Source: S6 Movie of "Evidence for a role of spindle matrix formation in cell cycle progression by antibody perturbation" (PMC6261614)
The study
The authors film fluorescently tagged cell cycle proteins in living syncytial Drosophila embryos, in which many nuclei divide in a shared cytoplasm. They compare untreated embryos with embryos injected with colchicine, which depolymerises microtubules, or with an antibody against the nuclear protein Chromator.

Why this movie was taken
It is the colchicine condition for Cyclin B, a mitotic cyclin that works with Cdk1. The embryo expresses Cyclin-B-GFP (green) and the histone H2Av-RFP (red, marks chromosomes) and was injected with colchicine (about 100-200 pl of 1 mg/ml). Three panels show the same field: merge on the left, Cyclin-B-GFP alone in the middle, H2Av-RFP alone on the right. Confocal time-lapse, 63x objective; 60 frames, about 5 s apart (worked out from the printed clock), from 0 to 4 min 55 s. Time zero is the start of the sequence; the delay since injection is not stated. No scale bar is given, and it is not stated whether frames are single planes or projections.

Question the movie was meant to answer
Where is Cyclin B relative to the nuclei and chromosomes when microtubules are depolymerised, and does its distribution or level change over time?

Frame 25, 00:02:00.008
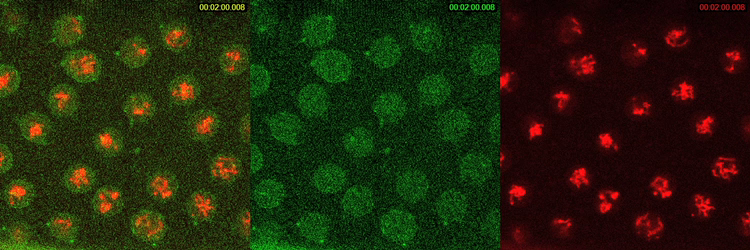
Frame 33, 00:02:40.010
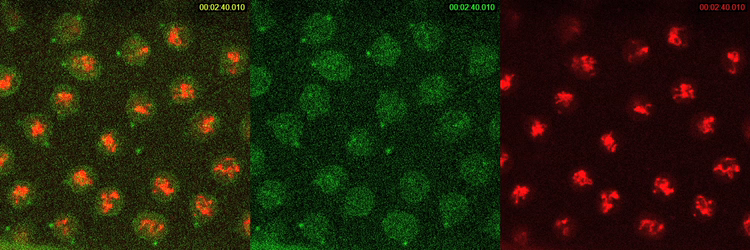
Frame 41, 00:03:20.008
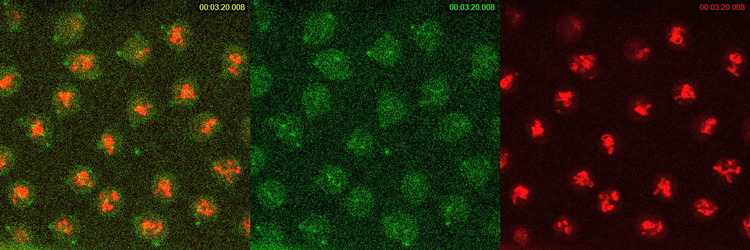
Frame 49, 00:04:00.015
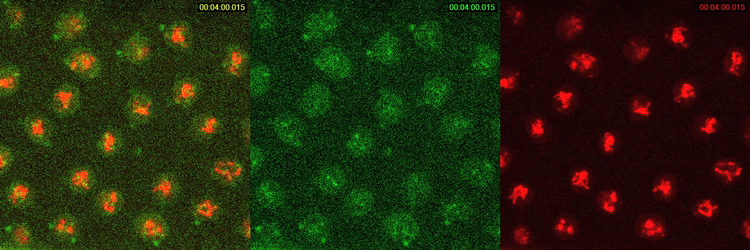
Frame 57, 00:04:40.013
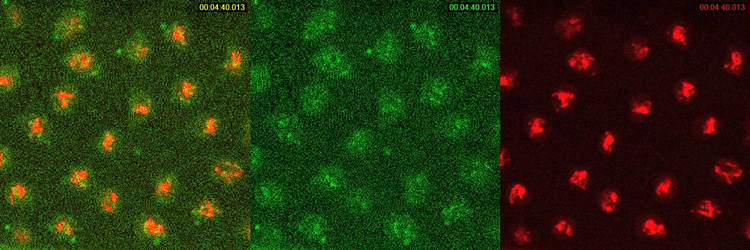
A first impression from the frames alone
Cyclin B foci build up at unaligned chromosomes late, after the rim is lost. Frames: the interior is diffuse at first; faint foci recur from about 2:00 and become steady spots or short streaks by 3:20-4:55. Known: in human cells Cyclin B1 gathers at kinetochores lacking microtubules and supports checkpoint signalling (PMC7298293, PMC6446853, cited in the notes). Inference: a kinetochore pool could sustain Cdk1 and the checkpoint locally here. The delay after condensation suggests that binding needs envelope opening or kinetochore maturation, though tighter clustering could simply make a weak signal visible.

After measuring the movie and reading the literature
Cyclin B spots on chromosomes, already reported
In one fly embryo without microtubules, Cyclin B gathers into a few spots at the clumped chromosomes of every nucleus measured as the nuclear rim signal fades, but the authors report and arrow this themselves, and Cyclin B also gathers on aligned chromosomes in an untreated embryo.

Cyclin B switches on Cdk1 for mitosis. In this microtubule-free embryo, Cyclin-B-GFP begins as a bright nuclear ring with an even interior and ends as a ragged nuclear cloud holding a few bright spots at the clumped chromosomes. The first reader's observation holds. Near-chromatin spots rose from 1 of 13 nuclei to 13 of 13, about 2.6 per nucleus, and their amplitude grew about 2.5-fold. A second run gave 0/16 rising to 19/19, with no detections in noise images. All are from one embryo. The rise starts around 1:30-2:00 and overlaps rim loss.

Two tests of the exact site were weak. Spots sat barely closer to histone signal than rotated positions, and average Cyclin B on versus off chromatin did not rise in one measure (1.14 to 1.10), although another showed a modest rise. 'On or beside' chromosomes is therefore as far as the pixels go. No movie carries a kinetochore marker.

Kinetochores remain the best inference. Polo-GFP, which the authors assign to kinetochores, forms similar spots under colchicine, and human Cyclin B1 occupies unattached kinetochores. In fly syncytial embryos Ndc80 loads only after envelope breakdown, which would suit a late arrival.

The stronger reading, a pool marking unaligned chromosomes and sustaining the checkpoint, is untested, and its specificity is not supported. In untreated S5, metaphase chromatin is enriched in Cyclin B in 7 of 7 nuclei (median ratio 1.81) and texture relative to the nuclear pool matches colchicine (0.23 against 0.24), with possible spindle contribution. Enrichment vanishes as Cyclin B is lost (13 of 26 above 1). In antibody-arrested S8, chromatin is instead depleted (0 of 22 above 1). Spot counts in S5 and S8 were not usable because the window caught rims.

The paper already reports this. Its text lists enhanced kinetochore localisation after colchicine; Fig 5C shows this movie with arrowheads on the 4:55 spots; Fig 5E, S2 Fig and S3 Fig diagram the dots.

The remaining new piece would be a delay after envelope opening. S7 texture rises late relative to nuclear contrast, but spot counts there do not clearly rise (22/26, 20/25, 25/32 nuclei) and nuclear contrast falls, so the delay is not shown. The result is real but published, and I score it low.

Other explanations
1. Pericentromeric or general chromatin binding, or enrichment between clumped chromosomes (about 15%). For: rotated controls and the flat chromatin ratio do not fix the site. Against: signal is punctate and covers a minority of H2Av.
2. Visibility: spots always present and revealed by chromosome clustering and rising gain (about 15% as a contributor, under 5% as the whole). For: clusters tighten, background rises. Against: amplitude rises about 2.5-fold and relative texture rises; Polo spots are clear while the rim is bright, though that is another movie with better signal.
3. Noise, bleed-through or overlying centrosomes (under 3%). Against: noise-image controls near 0; green-red correlation only about 0.2-0.3; centrosome-like spots seen separately outside nuclei.
4. Residual microtubules (under 5%). No spindle forms in S6, unlike S5.

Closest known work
Nearest: PMC6261614 (source, opened): same movie, same spots, same assignment, same contrast with untreated and antibody embryos. Left as new: only spot counts and timing.
PMC6446853 (passages opened): human CCNB1-GFP at unattached kinetochores, maximal in nocodazole, Mad1/Mps1 linked, lost on attachment. Differs: human, marker evidence, loss on attachment.
PMC7298293 (opened, only abstract and reference passages returned): human Cyclin B1 scaffolds MAD1 at the corona.
PMC3352094 (passages opened): in fly syncytial embryos Spc105/Mis12 assemble in prophase and Ndc80 only after envelope breakdown; no Cyclin B in the passages read, but it already offers a reason for late binding.
Searches 17, 18, 19, 23, 24 found nothing closer.

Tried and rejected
Noise explanation: rejected (even/odd split, noise-image detector).
Precise chromatin co-location: tested by rotation and by chromatin/off ratio; weak or flat, so not claimed.
Spots unique to microtubule loss: not supported, since S5 metaphase chromatin is enriched in 7/7 nuclei.
Cross-movie spot counting: failed as a test. In S5 and S8 the nuclei are smaller, so the 9-px window takes in the rim and cytoplasm; it scores S5 20/20 before metaphase and S8 22/22 late, although S8 chromatin is a dark hole (ratio 0.41, above 1 in 0/22). I use the chromatin ratio instead for those movies. S8 relative texture of 0.10-0.13 likewise includes the hole.
Delay after envelope opening: tested in S7 by count, not supported. S5 segmentation fails from about 614 s. Repeated frames in S7 and S8 were removed.

